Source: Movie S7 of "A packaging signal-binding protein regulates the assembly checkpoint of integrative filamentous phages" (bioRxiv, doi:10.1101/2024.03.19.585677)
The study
The authors study PSB15, a 15 kDa protein encoded by the Xanthomonas phage ϕLf-UK, and its relation to the phage packaging signal (PS, a DNA hairpin), the bacterial inner membrane and host thioredoxin. They use genetics, binding assays and live imaging.

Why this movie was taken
It belongs to a set comparing GFP-PSB15 in living bacteria across phage and host variants. Xanthomonas campestris pv. campestris cells (Xcc-TcR, carrying the pGII plasmid) were infected for 30 min at a multiplicity of 1. From the order of citation, this movie should be the phage with an antisense packaging signal, PS(-), and GFP-PSB15 carrying the T7A change (threonine 7 to alanine); the file itself does not state this. Grey signal is taken to be GFP-PSB15, by TIRF microscopy, which images only about 100 nm near the coverslip. Cells were also stained with FM4-64 (inner membrane); whether it is shown here is unclear. Single panel, 1 frame per second, printed clock 00:01 to 00:30 (s). No scale bar is visible.

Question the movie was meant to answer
Where does the GFP signal appear, and does it change in position, brightness or duration over time?

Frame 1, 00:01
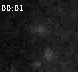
Filamentous phages leave a living host by extrusion: circular single-stranded phage DNA is coated with coat protein as it passes through an assembly complex in the envelope. In the related E. coli phages, a hairpin packaging signal stays exposed and marks where packaging starts [PMC10175506], and host thioredoxin is needed for assembly [PMC5408679]. PSB15 may do the matching job in ϕLf-UK, linking the packaging signal to the inner membrane, with thioredoxin acting on that complex; this is the idea the movie set can test. Here, if the movie's identity is as inferred, both sides are altered: the phage DNA carries an antisense signal and PSB15 carries T7A. GFP-PSB15 held at the membrane facing the coverslip should appear as a lasting focus, whereas freely diffusing protein should blur into a weak haze.

At this first time point, GFP-PSB15 shows no strong accumulation. Three weak patches, one elongated and two more compact, stand clear of the noise. They could be small membrane-associated pools, dilute protein near the coverslip side of cells, or autofluorescence. Cell outlines are not visible, so I cannot assign the patches to poles or sidewalls. Whether they persist over the coming seconds will help separate stable attachment from transient visits.

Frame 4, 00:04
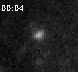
GFP-PSB15 has concentrated at one site within the thin layer next to the coverslip, in about two seconds. At 00:03 the weak upper patch resolves into two, the brighter of them more compact than before; at 00:04 a focus about three times its peak brightness stands within roughly half a focus width of it. New synthesis cannot explain such a rise, because GFP takes minutes to mature. Already fluorescent protein must have entered the layer, probably as a cluster or many copies reaching the inner membrane together, though a cell tilting or settling toward the glass would look similar.

The middle patch has now nearly vanished while the lowest one holds, so the weak pools are not all equally fleeting. Nothing shows that the lost protein moved into the focus. If the inferred identity is right, neither a sense packaging signal nor threonine 7 is strictly required for PSB15 to reach this zone.

One time point cannot show stable attachment; the focus's lifetime will be the test. A tilted blank margin at 00:03 suggests the frames were shifted and rotated into register, so small displacements must be read with care.

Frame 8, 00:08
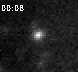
GFP-PSB15 is now being retained: the focus has lasted from 00:04 to 00:08 at essentially the same place. Free GFP diffuses at several square micrometres per second in E. coli cytoplasm [PMC3182251], so an unbound fusion of about 40 kDa should cross a bacterium in well under a second; something is restraining this pool. Attachment to the inner membrane is the likely reason, but a large, slow-moving cluster lying close to it would look alike, since TIRF reports nearness to the glass rather than binding. If the frames were realigned, the fixed position is relative to that alignment, whereas the persistence does not depend on it.

At 00:07 the focus loses about a quarter of its peak but spreads, so its total falls much less; blur from motion or focus explains much of this dip. At 00:08 it is brightest and tight again, which does not by itself establish recruitment. Photobleaching has not visibly depleted the pool. The lowest weak patch also persists, and a faint signal has entered at the field edge.

If the inferred identity holds, PSB15 with T7A can stay here for at least four seconds without a sense packaging signal. That shows retention, not phage assembly; whether it is ever released remains open.

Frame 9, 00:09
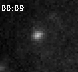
GFP-PSB15 is still held at the same site, now for a fifth second, but less of its signal reaches the camera: the focus has lost roughly a quarter of its total brightness since 00:08 without widening, while its centre has hardly moved. This differs from 00:07, when much of the drop in peak came from spreading. Protein escaping sideways along the membrane should leave a shifted or trailing spot, and none is evident. Because the earlier dip reversed within a second, I would not yet call this release.

A drop in brightness at constant width says something about the pool. If it holds only a few copies, blinking or bleaching of individual GFPs could produce it; in a large cluster those would average out, and the whole cluster would more likely have moved a few tens of nanometres deeper. Continued decline would favour bleaching or departure.

The lowest weak pool, present since 00:01, has now sunk into the background after about eight seconds. The signal at the field edge is about twice as strong as at 00:08, so dimming is not shared across the field, and nothing shows exchange with the focus.

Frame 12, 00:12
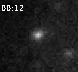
GFP-PSB15 is still being retained at the first site, now for about eight seconds. The dip at 00:09 was not the start of release: the focus recovered by 00:10, stayed bright and compact at 00:11, and is only modestly dimmer at 00:12, with its centre nearly fixed. Irreversible bleaching cannot explain that recovery; small depth movements, blinking or exchange of copies still can.

Other pools behave differently. The signal at the field edge strengthens at 00:10 and is gone at 00:11, while a weaker focus, about a third as bright at its peak but just as compact, appears at a separate site at 00:12. Since the main focus stays bright throughout, a focus shift across the whole field is a poor explanation. Local arrivals and departures are more likely, although the edge signal may simply have left the field. Nothing shows protein travelling between sites.

If the inferred identity holds, PSB15 T7A may form both lasting and brief membrane-proximal pools without a sense packaging signal. The newcomer's persistence is untested.

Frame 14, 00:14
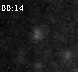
About half of the GFP-PSB15 signal at the first site has abruptly left the coverslip-side layer or gone dark, and the remainder is less concentrated. The pool is still bright and compact at 00:13, then at 00:14 only a dimmer, broader and uneven patch remains at nearly the same place. Steady bleaching should have worn the pool down gradually, so a sudden drop after about ten seconds better fits a cluster detaching, breaking up or moving deeper. The patch's ragged, widened shape hints at dispersal, but with so little signal, noise or blur could produce it. Because earlier dips reversed, release needs a sustained loss.

The newer pool persists from 00:12 to 00:14, so it is more than a one-second visitor. It dims only modestly, so a field-wide focus shift is unlikely to explain the whole drop.

The lowest weak pool, present from 00:01 to 00:08 and nearly absent since, is back at almost its old place at 00:14. That hints at a site or cell contact visited more than once, with no visible track linking it to the lost protein. If the inferred identity holds, PSB15 T7A might leave the membrane zone after seconds; any thioredoxin role is untested here.

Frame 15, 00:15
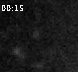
GFP-PSB15 continues to disappear from the first site: the uneven patch left at 00:14 is now a faint residue at nearly the same place, holding little more than a tenth of the signal seen at 00:13. Unlike the earlier dips, which rebounded within about a second, this loss has deepened over two frames. Release or dispersal of the pool is therefore more likely, though a cluster moving deeper or its last GFPs bleaching would look similar.

The second pool has also vanished after about three seconds, so its hold was much shorter. Both losses falling together brings a field-wide focus shift back into consideration. Against that, a weak patch with a fainter extension brightens at another site, and the pool that had returned at 00:14 to its place from the start of the movie persists, broader and dim. The newcomer is far weaker than the lost focus and no track joins them, so it is not evidence of transfer.

If the inferred identity holds, PSB15 T7A's stay here is finite, roughly ten seconds at the main site, unless signal returns.

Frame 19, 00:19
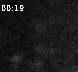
GFP-PSB15 does not rebuild a strong focus from 00:15 to 00:19, so the loss from the first site has now lasted several seconds, unlike the one-second dips. That supports release, dispersal or movement out of the thin TIRF layer, although bleaching of the remaining copies could also keep the site dark.

Weaker pools remain. The patch that brightened with an extension at 00:15 is visible in every frame. It holds nearly still until 00:16, broadens at 00:17, and by 00:18 is compact again, almost as bright, and centred most of a focus width away. A freely diffusing protein would have blurred out, so this pool is probably restrained, sliding along the membrane or carried by a wobbling cell. The faint residue, probably from the first site, shifts the opposite way, to near where the weak upper patch lay at 00:01, while the lowest pool stays almost in place. Stage drift or realignment of the frames as a rigid whole therefore does not explain these movements.

If the inferred identity holds, PSB15 T7A still lingers in small pools after the main one is lost, without showing where the lost protein went.

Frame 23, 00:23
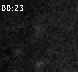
GFP-PSB15 is collecting again near the membrane, but in a modest pool rather than a rebuilt strong focus. The lowest pool, present since 00:14, nearly doubles at 00:20, stays bright at 00:21, then weakens by 00:22 while remaining visible and nearly stationary through 00:23. Local arrival of already fluorescent protein, or a small cluster moving closer to the glass, could produce this; bleaching alone could not.

The neighbouring pool broadens and dims at 00:20, partly recovers at 00:21, then moves back and by 00:23 is centred where it lay at 00:15, at lower brightness. An out-and-back excursion fits a pool that stays restrained and is carried by a wobbling cell, or that shuttles along a short stretch of membrane, better than one sliding away. The stationary lowest pool argues against drift of the whole field. The opposite brightness changes at 00:20 do not show transfer, because no signal bridges the two sites.

If the inferred identity holds, PSB15 T7A can still linger here without a sense packaging signal, and its weak pools last for many seconds. They stay weaker than the first focus; bleaching, fewer copies or greater depth could each explain that.

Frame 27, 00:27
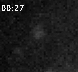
GFP-PSB15 keeps turning over near the coverslip: one small pool is lost while protein gathers again beside the first focus's site. The lowest pool dims at 00:24 and is gone from its place by 00:25, after about eleven seconds, a stay as long as the main focus's. A weak signal then appears at the nearby field edge and lasts to 00:27. This could be the same pool sliding there or carried by a moving cell, or a separate arrival; one-second sampling cannot tell.

Meanwhile the faint haze left around the first site becomes clearly brighter at 00:27, centred within about a quarter of a focus width of where the bright focus stood. Its peak is only about a quarter as bright, and it stays broader, so its protein is probably spread over a wider membrane patch, held in a loose cluster or moving during the exposure. Its rise shows that unbleached protein is still available and can revisit the same place. The third, dim patch hardly changes, which argues against field-wide refocusing.

If the inferred identity holds, PSB15 T7A still reaches this zone repeatedly without a sense packaging signal, but nothing since the first focus has matched its brightness. One frame cannot show whether the new gathering will last.

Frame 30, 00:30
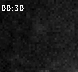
GFP-PSB15 does not hold the gathering beside the first site: most of its signal is gone by 00:28, leaving a faint, broad haze nearby through 00:30. A one-second rise is a brief visit or depth fluctuation, so it is not evidence of a new retained pool. The neighbouring dim patch lasts through 00:28, about fourteen seconds after it brightened at 00:15, then sinks toward background by 00:29. The edge signal also weakens, but is faintly visible again at 00:30. With so little signal left, departure, bleaching and a slight focus change cannot be separated.

Over the whole movie, GFP-PSB15 formed one strong pool, held for about ten seconds and lost within two. Later pools were weaker but not all shorter-lived: two lasted about as long or longer, others only one to three seconds. Brightness therefore does not predict how long a pool stays.

If the inferred identity holds, PSB15 T7A can still reach and linger near the membrane without a sense packaging signal, but the hold is finite. Whether either change shortens or prolongs it, and whether thioredoxin drives release, needs the matching movies and many more foci.

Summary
Filamentous phages leave living cells by passing coat-wrapped DNA through the envelope. PSB15 is proposed to bring the packaging signal to the inner membrane, with thioredoxin later acting on that complex. TIRF follows only the GFP-PSB15 lying close to the coverslip.

At 00:01, GFP-PSB15 gives only weak patches. By 00:04 it has concentrated into one bright, compact focus, too quickly for new synthesis. That pool stays almost fixed until 00:13, with reversible dips at 00:07 and 00:09, so its protein is restrained, probably at the membrane. About half is lost at 00:14 and nearly all by 00:15; a weaker second pool lasts from 00:12 to 00:14. Dimmer pools remain, one from 00:14 to 00:24 and one from 00:15 to 00:28, and protein briefly gathers again beside the first site at 00:27. Only faint haze remains at 00:30. Detachment, dispersal or movement deeper could explain the main loss. Bleaching alone is unlikely: in another movie of the set a comparable focus stays bright for over 90 seconds, although equal illumination is assumed. DNA, thioredoxin and phage export are not visible.

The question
The movie answers this partly. GFP-PSB15 appears mainly as one focus in the coverslip-side layer, held nearly in place for about ten seconds (00:04–00:13), fluctuating in brightness, then lost over 00:14–00:15. Other pools are weaker. Some last one to three seconds, but two last as long as the main focus or longer, and one of these moves most of a focus width away and back. The signal therefore changes clearly in brightness and duration, but the main focus hardly changes position. The frames appear to have been realigned, so that stability is relative to the alignment.

Without cell outlines or a visible membrane marker, I cannot place it at a pole or sidewall, or prove membrane binding. If this is PS(-) phage with PSB15 T7A, neither a sense signal nor threonine 7 is strictly required for a temporary stay. Strong foci in the other movies I checked last from about seven to more than 90 seconds, so one ten-second stay cannot show an effect on duration; that needs many foci of known identity.

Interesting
First, the main pool gathers and is lost in steps of a second or two. PSB15 may arrive and leave as a cluster rather than copy by copy. Confidence is moderate for the abruptness, low for the cause. Faster imaging, calibrated single-GFP brightness and simultaneous TIRF and epifluorescence would separate clustering from bleaching or depth movement.

Second, the focus dims and recovers while its centre stays nearly fixed. Much of the dip at 00:07 is spreading, so blur is likely there; at 00:09 total signal falls by about a quarter without widening, so depth movement, blinking or exchange of copies remains possible. Foci in the other movies checked fluctuate at least as much, so this is not special to this variant. Photobleaching only the focus, with a fixed membrane reference for depth, would test exchange.

Third, GFP-PSB15 returns to the same places. The lowest weak pool occupies one site from 00:01 to 00:08 and again from 00:14 to 00:24, and the gathering at 00:27 lies beside the first focus's site. These could be preferred membrane sites, perhaps assembly complexes, but chance, autofluorescence or simply where a cell touches the glass could explain them. Confidence is moderate for the reuse, low for its meaning. Mapping many visits against cell outlines and a labelled assembly protein, with GFP-only and uninfected controls, would test it.

